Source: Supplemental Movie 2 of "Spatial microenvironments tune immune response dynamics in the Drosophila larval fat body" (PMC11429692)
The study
The authors inject bacteria into early third-instar Drosophila larvae and use live light sheet microscopy to study expression of antimicrobial peptides in the fat body, an organ functionally similar to the liver.

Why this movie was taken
To follow reporter expression over time in single cells of a living larva injected with E. coli-tdTomato. Green is DptA-GFP, a transcriptional reporter for the antimicrobial peptide Diptericin-A; GFP is very stable, so signal accumulates. Magenta is His-RFP marking fat body nuclei (cg-Gal4 in the movie legend); the injected bacteria are also red-fluorescent. The larva is glued ventral side down. Each frame is a maximum intensity projection of a light sheet stack; anterior is left. The clock runs from 0 to 175 min, about 5 min per frame; 0 min is 5 h after injection (6 h if this is Movie 3). Scale bar 500 µm.

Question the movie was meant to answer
How does DptA-GFP signal in fat body cells change over time after infection, and does this differ between regions of the tissue?

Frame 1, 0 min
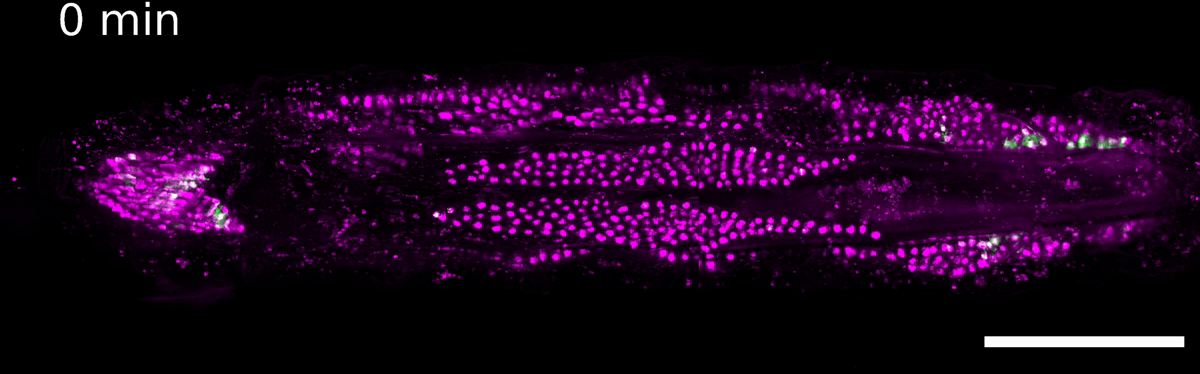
The larval fat body is a sheet of large polyploid cells bathed in hemolymph, combining liver-like metabolism with the secretion of antimicrobial peptides. From other work, DAP-type peptidoglycan from Gram-negative bacteria such as E. coli activates the receptor PGRP-LC and the Imd pathway. The NF-κB factor Relish is then cleaved, enters the nucleus and switches on Diptericin-A. Because hemolymph circulates, one might expect all fat body cells to respond together; following DptA-GFP in single cells tests that.

Five or six hours after injection, the response is patchy. His-RFP nuclei outline an anterior cluster, two long central lobes and lateral strips running toward the tail, yet most of these cells lack detectable DptA-GFP. Reporter has built up in scattered cells of the anterior cluster and the posterior lateral lobes, where GFP fills the cytoplasm of a few cells beside silent neighbours. The central lobes are almost entirely off. Since GFP must be made and mature, these cells probably activated the promoter earlier; others may be induced but still below detection. Specks outside the lobes could be tdTomato bacteria, free or engulfed, or His-RFP hemocytes, since cg-Gal4 is also active in blood cells. One frame cannot tell whether the bright regions started earlier or simply express more strongly.

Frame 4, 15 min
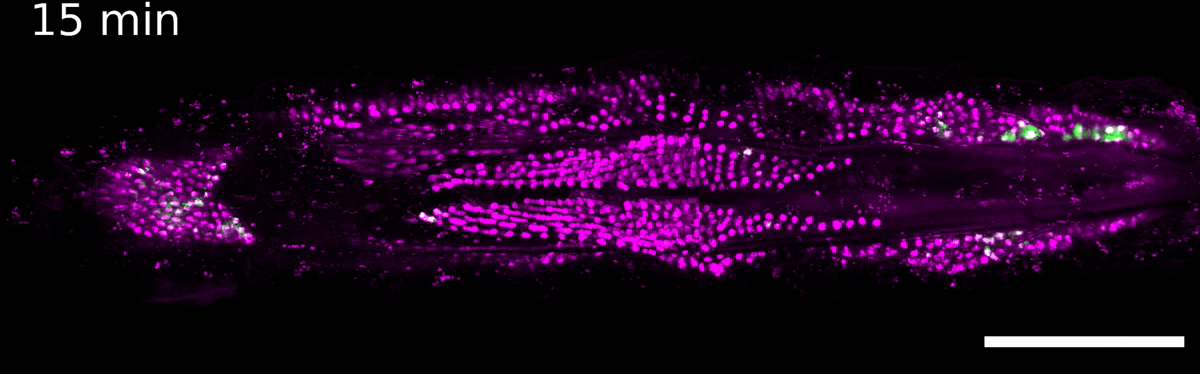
The same regions keep leading, and the posterior response grows. In the brighter posterior lateral lobe, summed DptA-GFP rises by roughly three quarters in these 15 minutes, climbing at every step, as expected if cells that are already on keep transcribing and translating a stable reporter.

The anterior cluster changes shape and its GFP pattern shifts from frame to frame, with no net gain. Because GFP is too stable to vanish and return within minutes, this is probably the living larva moving its fat body during imaging, not cells switching off and on. The central lobes also shift, their nuclei bunched and streaked by 15 min.

Those central lobes stay almost silent, with GFP in only seven or eight of about 300 nuclei. Two cells at an anterior tip have been positive since the first frames. So has an isolated cell at the edge of the other lobe's posterior half, and its signal has about doubled, so it is an early responder still accumulating reporter. Its neighbours remain dark, so induction does not visibly spread from cell to cell here.

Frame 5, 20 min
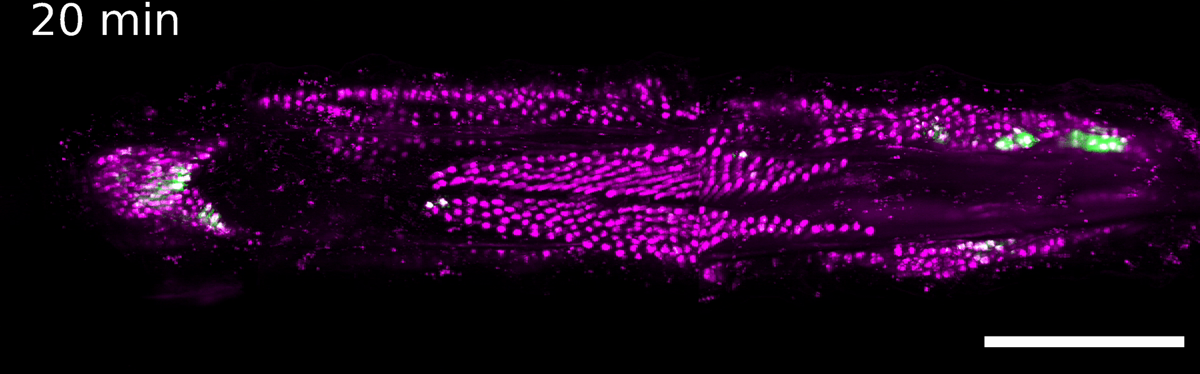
The anterior fat body has been squeezed and displaced, yet its rise in DptA-GFP is probably at least partly real. Its posterior edge has shifted toward the head, and nuclei in the middle are streaked and crowded where GFP looks brightest. Summed GFP there is about 1.7 times its 15-min value, while His-RFP from the same tissue falls slightly. A maximum projection keeps only the brightest point along each line, so stacked cells fill gaps but do not add their brightness. Bringing bright cells into better view could still contribute, and a single five-minute step cannot separate the two. The positive group at the cluster's trailing corner persists.

In the brighter posterior lateral lobe, the positive cells form fuller, brighter patches, and summed GFP is up by about 40%, continuing the rise of the previous 15 minutes. The central lobes remain nearly silent. Their isolated posterior cell is still positive and brighter than at the start, and the two neighbouring positive cells at the anterior tip persist.

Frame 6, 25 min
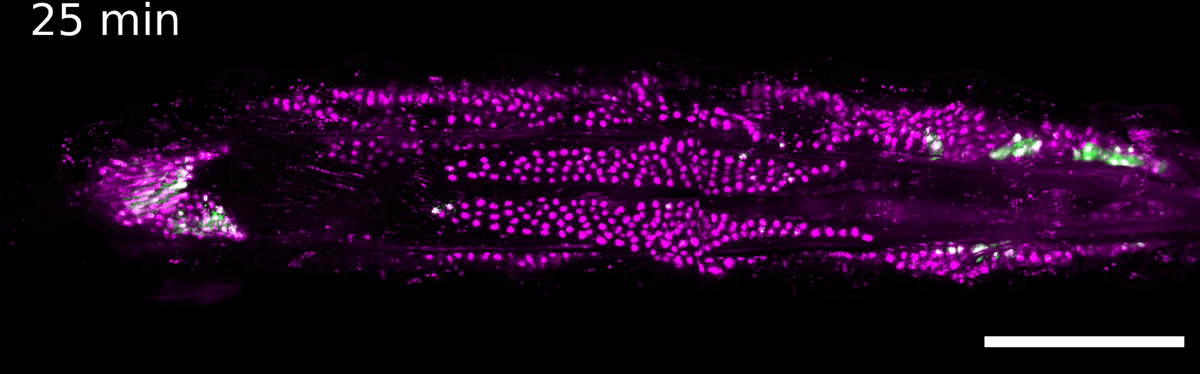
The larva has moved again, and as its fat body stretches, more of the anterior response is exposed. The central lobes have relaxed, their nuclei no longer bunched across mid-body, and the anterior cluster has extended back toward the tail. Its trailing prong now resolves into many separate nuclei in DptA-GFP-positive cytoplasm, while the part ahead is sheared into streaks. About half of the resolved anterior nuclei are positive, up from under 40%. The cluster's GFP keeps rising although it is no longer squeezed, which argues for real accumulation alongside better exposure.

In the brighter posterior lateral lobe, the positive cells lie in a longer, thinner chain. It looks dimmer, but its summed GFP is unchanged, so the same stable reporter is spread over a larger area.

Faint GFP also appears in a cell beyond this chain and near the rear tip of the opposite lateral lobe. Previously blurred nuclei became distinct nearby in the same interval, so these cells were probably already positive and moved into better view. The positive cells at the central lobe tip persist among dark neighbours, so the regional difference survives the movement.

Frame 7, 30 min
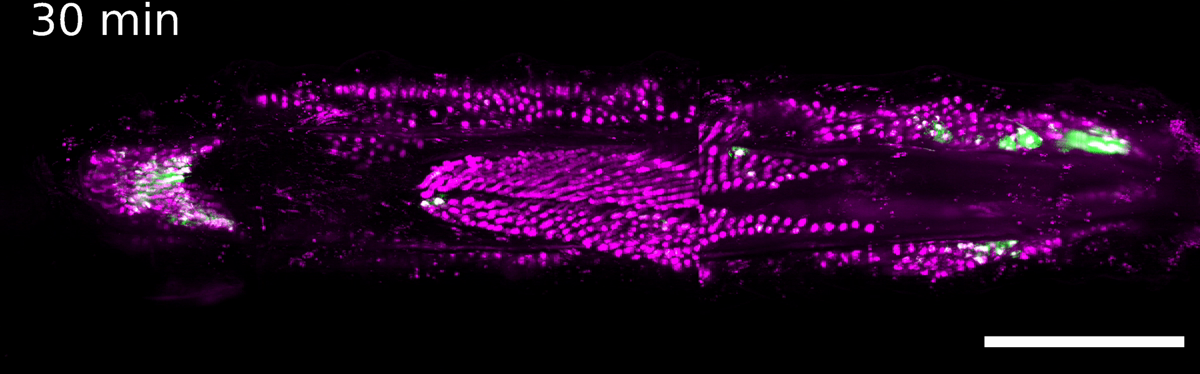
The larva moves its fat body strongly during this interval, but the pattern of Diptericin-A induction holds. The front halves of the central lobes swing together and their nuclei are drawn into oblique rows, probably because the tissue slid while the stack was being recorded. The abrupt mismatch at mid-body suggests that front and rear were imaged separately and joined, so some of the mid-body bunching I attributed to contraction may come from that join.

The same two cells at the tip of one central lobe stay DptA-GFP-positive. A tip nucleus in the opposite lobe looks weakly positive in both frames, hinting that the tips respond more readily than the cells behind them. The isolated cell in that lobe's posterior half now has GFP in the cytoplasm around its nucleus, confirming a genuine responder.

In both posterior lateral lobes, GFP patches look fuller and brighter. In the brighter one, summed GFP is about 40% above its value at 25 min, and equally far above 20 min, when the tissue lay similarly. Continued accumulation explains this better than overlap.

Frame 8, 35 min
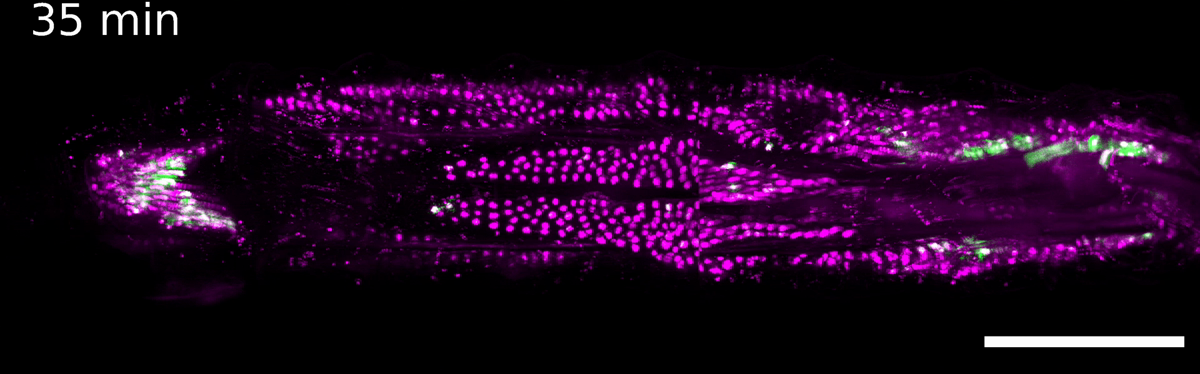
The larva relaxes its central fat body, giving a clearer view of which cells have induced Diptericin-A. The oblique rows resolve into two separate lobes of round, evenly spaced nuclei. This quick recovery supports sliding during imaging rather than a change in the cells.

The two DptA-GFP-positive cells at one lobe's tip persist, and the weakly positive tip nucleus of the opposite lobe is again visible, strengthening the case for responsive tips. A few nuclei farther back also carry a faint GFP overlap, as expected if soluble GFP enters the nucleus. These could be early responders, but blurring may have hidden them at 30 min, and most neighbours remain dark.

The posterior lateral lobes now extend toward the tail, and their positive cells spread into thinner, partly streaked chains. Their summed GFP does not fall as they thin, so the same reporter is being redistributed and the fuller patches at 30 min held real accumulation. Anterior GFP is sheared into bands, which blurs the identity of the cells, but its total still rises by about 15% while His-RFP does not, pointing to continued expression.

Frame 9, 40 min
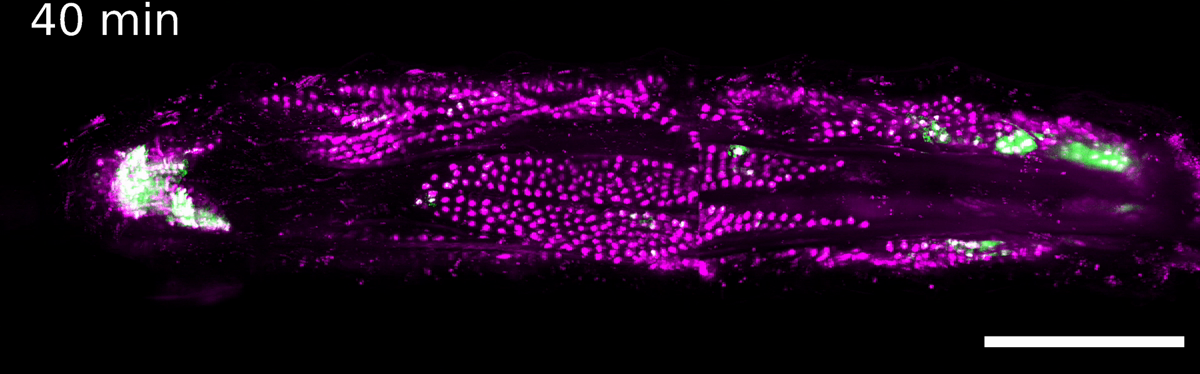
The larva shifts its fat body again, bringing into view lateral tissue with responders not obvious before. On one side, behind the anterior cluster, the lateral sheet swings inward and shows many more nuclei in oblique rows. A few overlap with DptA-GFP while similarly bright neighbours do not, which argues against simple His-RFP bleed-through. The serrated row of positive spots may be one or two cells smeared as the tissue slid, but a second group farther back consists of separate positive nuclei. These cells may have lain out of view or only now be crossing detection.

The central lobes draw together but remain mostly silent. Their tip cells persist, and several nuclei near mid-body again show GFP overlap, supporting the low-level responders suspected at 35 min; positive central nuclei roughly double, to about 30 of 310. The isolated cell in one lobe's posterior half is clearer too.

The anterior cluster and posterior lateral chains contract into compact, bright patches. Anterior GFP rises far more than His-RFP, by about three quarters against one sixth, so packing cannot account for all of it; contraction probably adds to a continuing accumulation.

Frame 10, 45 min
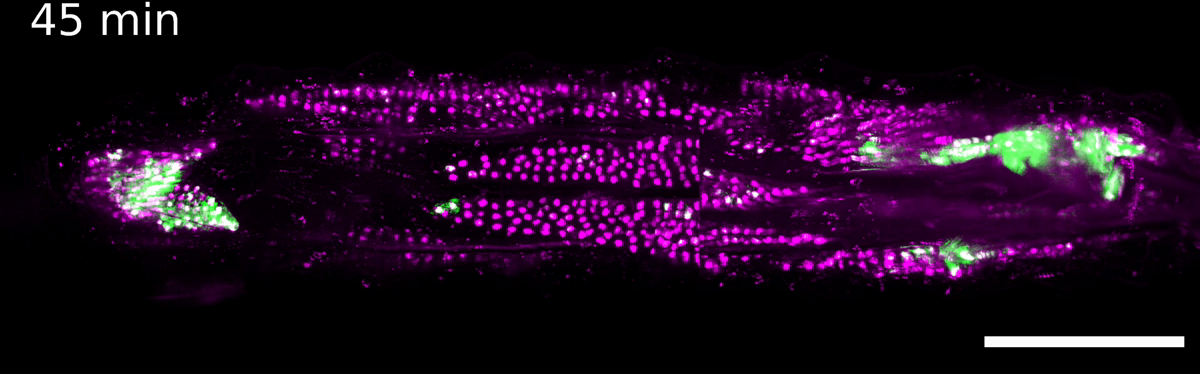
The larva moves its rear fat body sharply, and the Diptericin-A response there looks suddenly larger. In the brighter posterior lateral lobe, DptA-GFP patches grow much broader and nearly join into a band, while nearby nuclei are drawn into repeated, comb-like copies. Such copies suggest that cells crossed several optical planes and were recorded more than once in the projection, which would enlarge the patches without new expression. Deeper positive cells may also have rolled into view. Summed GFP there doubles, and five minutes is too short for transcription and GFP maturation to explain this jump. The opposite lobe's fan-shaped GFP fits the same motion.

The anterior cluster, by contrast, stretches out again and keeps the high GFP it reached at 40 min, so that rise was mostly real accumulation.

The central lobes separate again, and one tip's DptA-GFP-positive cells stand out beside mostly dark neighbours. The mid-body overlaps recur in slightly more nuclei, supporting weak responders. The lateral sheet behind the anterior cluster retracts, yet about seven of its nuclei, now round, still overlap with GFP, so responders there are real.

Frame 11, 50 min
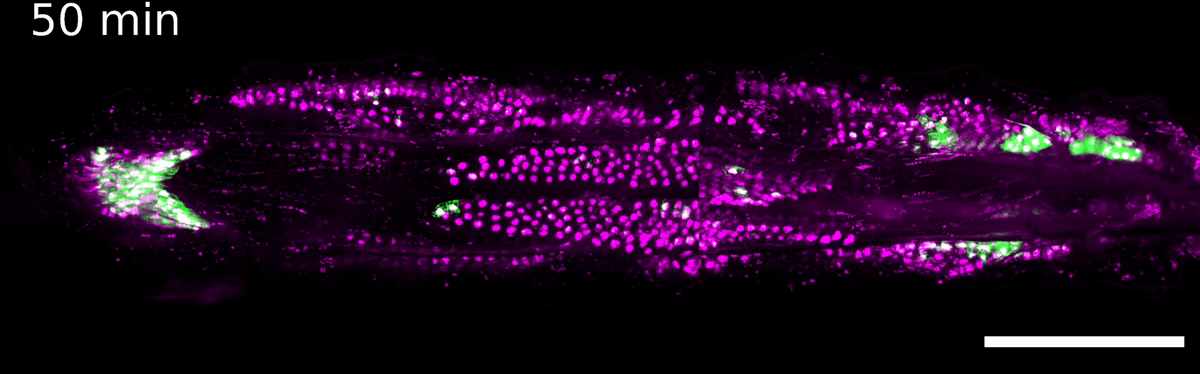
The larva relaxes its rear fat body, and the sudden enlargement of the Diptericin-A response there reverses, confirming that it came mainly from movement. In the brighter posterior lateral lobe, the near-continuous DptA-GFP band separates into discrete groups of positive cells, with a stretch of little signal between the two rearmost. Many nuclei farther forward become round again. Stable GFP could not be cleared in five minutes.

The opposite lobe's fan collapses into a narrow chain along the inner edge, where GFP overlaps several nuclei while those on the outer side remain mostly dark. Neighbouring cells exposed to the same hemolymph therefore appear to differ in induction, perhaps through local differences in Imd signalling or cell state.

The central lobe's tip responders persist. Nuclei near its mid-body again overlap with GFP, and positive cells now show just behind the join in the opposite lobe, but most central cells remain dark. The anterior cluster opens into two tail-pointing prongs, both containing positive cells, probably another change of shape.

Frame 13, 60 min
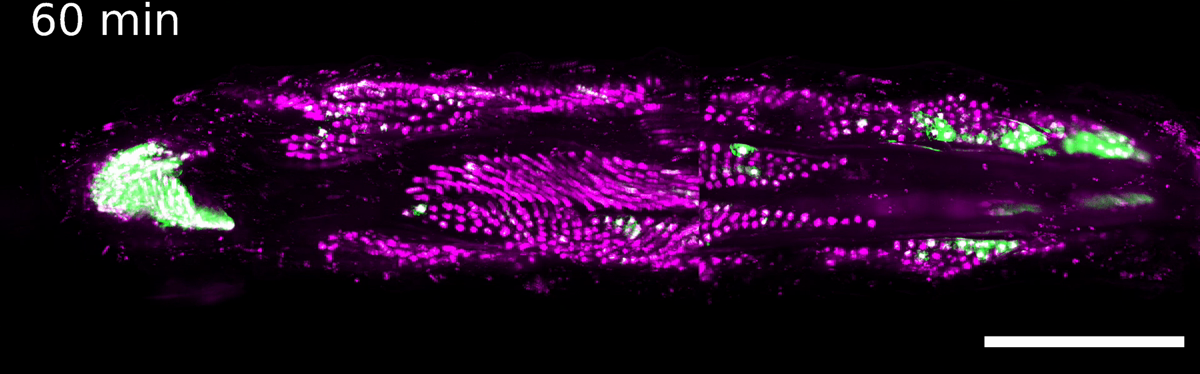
The central lobes are now recruiting Diptericin-A responders: over these ten minutes the share of their nuclei with visible DptA-GFP doubles from about 11% to 22%. Near mid-body, nuclei that already overlapped faintly with GFP have shifted headward with their lobe, and GFP now appears around them in a mesh, as expected for cytoplasm squeezed between lipid droplets. In the opposite lobe's posterior half, the isolated cell I have been following shows fuller cytoplasmic GFP around a round nucleus. Most neighbours remain dark, but responders lie next to one another more often than chance would place them, so induction is patchy rather than purely cell by cell.

The larva meanwhile slid its front tissue headward, drawing central nuclei into oblique streaks and closing the anterior prongs into a dense mass. Its GFP rises by about 60% against 15% for His-RFP, so most of the gain is probably new reporter, and much of it now reaches the display's ceiling. Positive nuclei also become more numerous in the lateral sheet behind it.

The posterior lateral lobes also keep brightening. Faint GFP near the rear midline lacks clear nuclei and could be gut or out-of-focus fat body.

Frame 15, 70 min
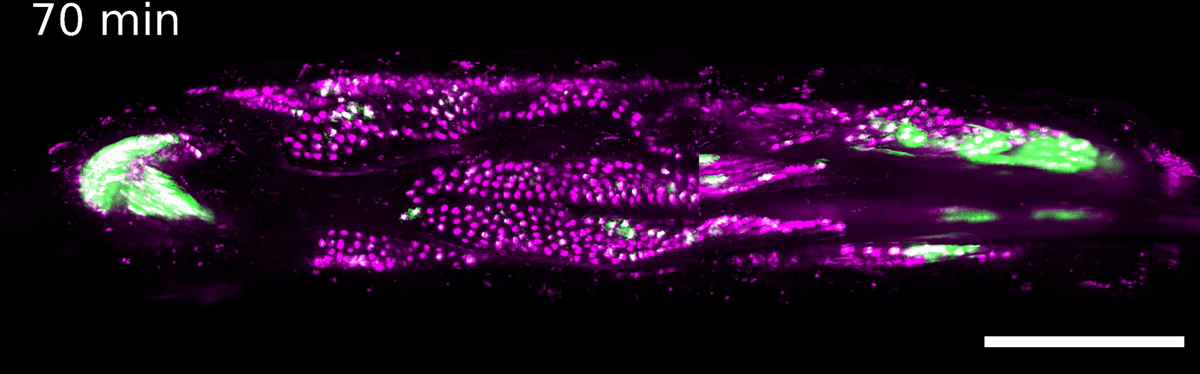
The lateral fat body behind the anterior cluster now clearly contains a group of Diptericin-A responders. As this sheet unfolds, its nuclei become mostly round, and several sit in DptA-GFP-positive cytoplasm among dark neighbours.

The central lobes also relax: their tip pair and mid-body group persist, and weak GFP overlaps more nuclei near mid-body in the opposite lobe. About a third of central nuclei are now positive, against a fifth at 60 min; better exposure may contribute, but the rise continues the earlier trend. The anterior cluster is now almost entirely filled with GFP and partly at the display's ceiling, so its later gains will be hard to see.

While the rear lay still until 65 min, GFP in the brighter posterior lateral lobe rose by about a tenth in five minutes, a fair measure of accumulation without movement. The rear then slid headward, pressing the two rearmost positive groups together, so their apparent merger is probably overlap rather than new induction. The two midline GFP bodies sharpened and moved with them; deeper fat body seems plausible, but gut could be dragged along too.

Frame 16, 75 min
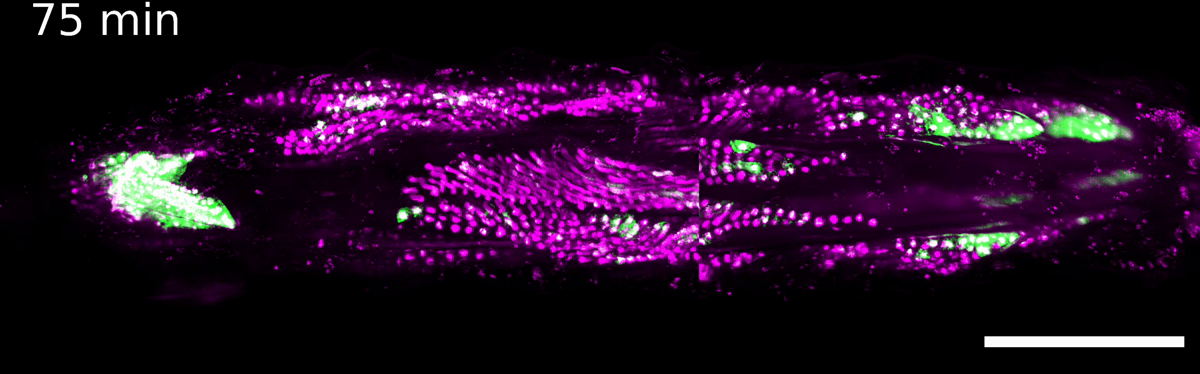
The larva relaxes its rear fat body tailward, and the merged Diptericin-A responders in the brighter posterior lateral lobe come apart again. A clear gap now separates the two rearmost groups, confirming that their merger at 70 min was overlap. With nuclei round again, the pattern within each lobe is easier to read: on both sides DptA-GFP-filled cells lie mainly along the inner edge, while many outer cells a cell or two away remain dark. This repeated arrangement hints at local control of competence, not just exposure to circulating peptidoglycan.

In the central lobe's posterior half, the isolated edge cell has become one of a loose group: two cells nearer the midline, only weakly positive earlier, now have GFP-filled cytoplasm of their own. Farther forward, nuclei streak obliquely with motion, but the tip and mid-body positives persist.

The midline GFP bodies dim and shift, probably leaving focus; their identity stays open. Clusters of specks much smaller than fat body nuclei also appear there, possibly hemocytes or bacteria they have engulfed.

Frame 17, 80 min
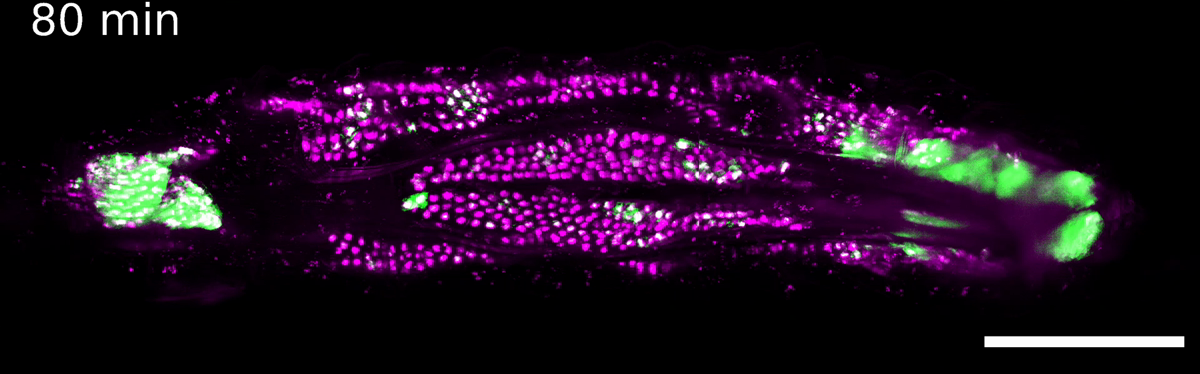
The larva swings its rear fat body headward and inward, exposing more strongly induced tissue at the tail. The brighter posterior lateral lobe now continues as a chain of DptA-GFP-filled masses to the rear end, with another large mass beside the midline. Five minutes is too short to make that much GFP, so these cells were almost certainly on already but poorly exposed. Their nuclei are mostly unresolved, suggesting out-of-focus tissue, so I cannot count responders. The rear midline mass could be one of the faint midline bodies seen earlier, making deeper fat body more plausible than gut. GFP in the opposite lobe largely drops from view, so the inner-edge pattern may partly reflect how the tissue is folded.

The central lobes now align across the former join, with round nuclei. Small groups of responders stand out toward the rear of both, and the tip pair persists, while most cells stay dark. The lateral sheet's positive cells also persist, so regional and cell-to-cell differences both hold.

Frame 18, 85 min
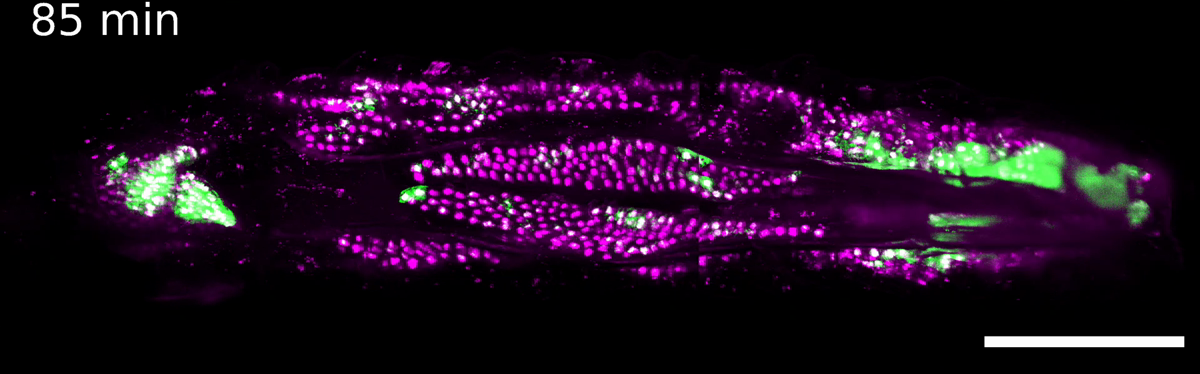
The larva relaxes its rear fat body, and the tail tissue that was blurred at 80 min now resolves into identifiable Diptericin-A responders. In the brighter posterior lateral lobe, roughly a dozen His-RFP nuclei appear inside the rearmost large DptA-GFP mass, so this is fat body, and nearly every resolved nucleus in it lies in GFP-filled cytoplasm. That near-uniform induction contrasts with the mosaic farther forward, where positive and dark cells still mix. The strong rear signal thus probably reflects a higher fraction of responding cells, although overlap in projection could hide dark ones.

Behind a sharp edge, perhaps cut by motion during imaging, the tail-end GFP becomes dim and fragmented; stable GFP points to focus loss, not shutdown. Ahead of it lie one midline body and a strip beside the opposite lobe. The rearward midline body is not seen separately, so it may still be part of the tail mass.

GFP-positive cells reappear in the opposite lobe, confirming they were only hidden. Central lobes and lateral sheet keep their responders, and the central share of positive nuclei edges up from about 31% to 38%.

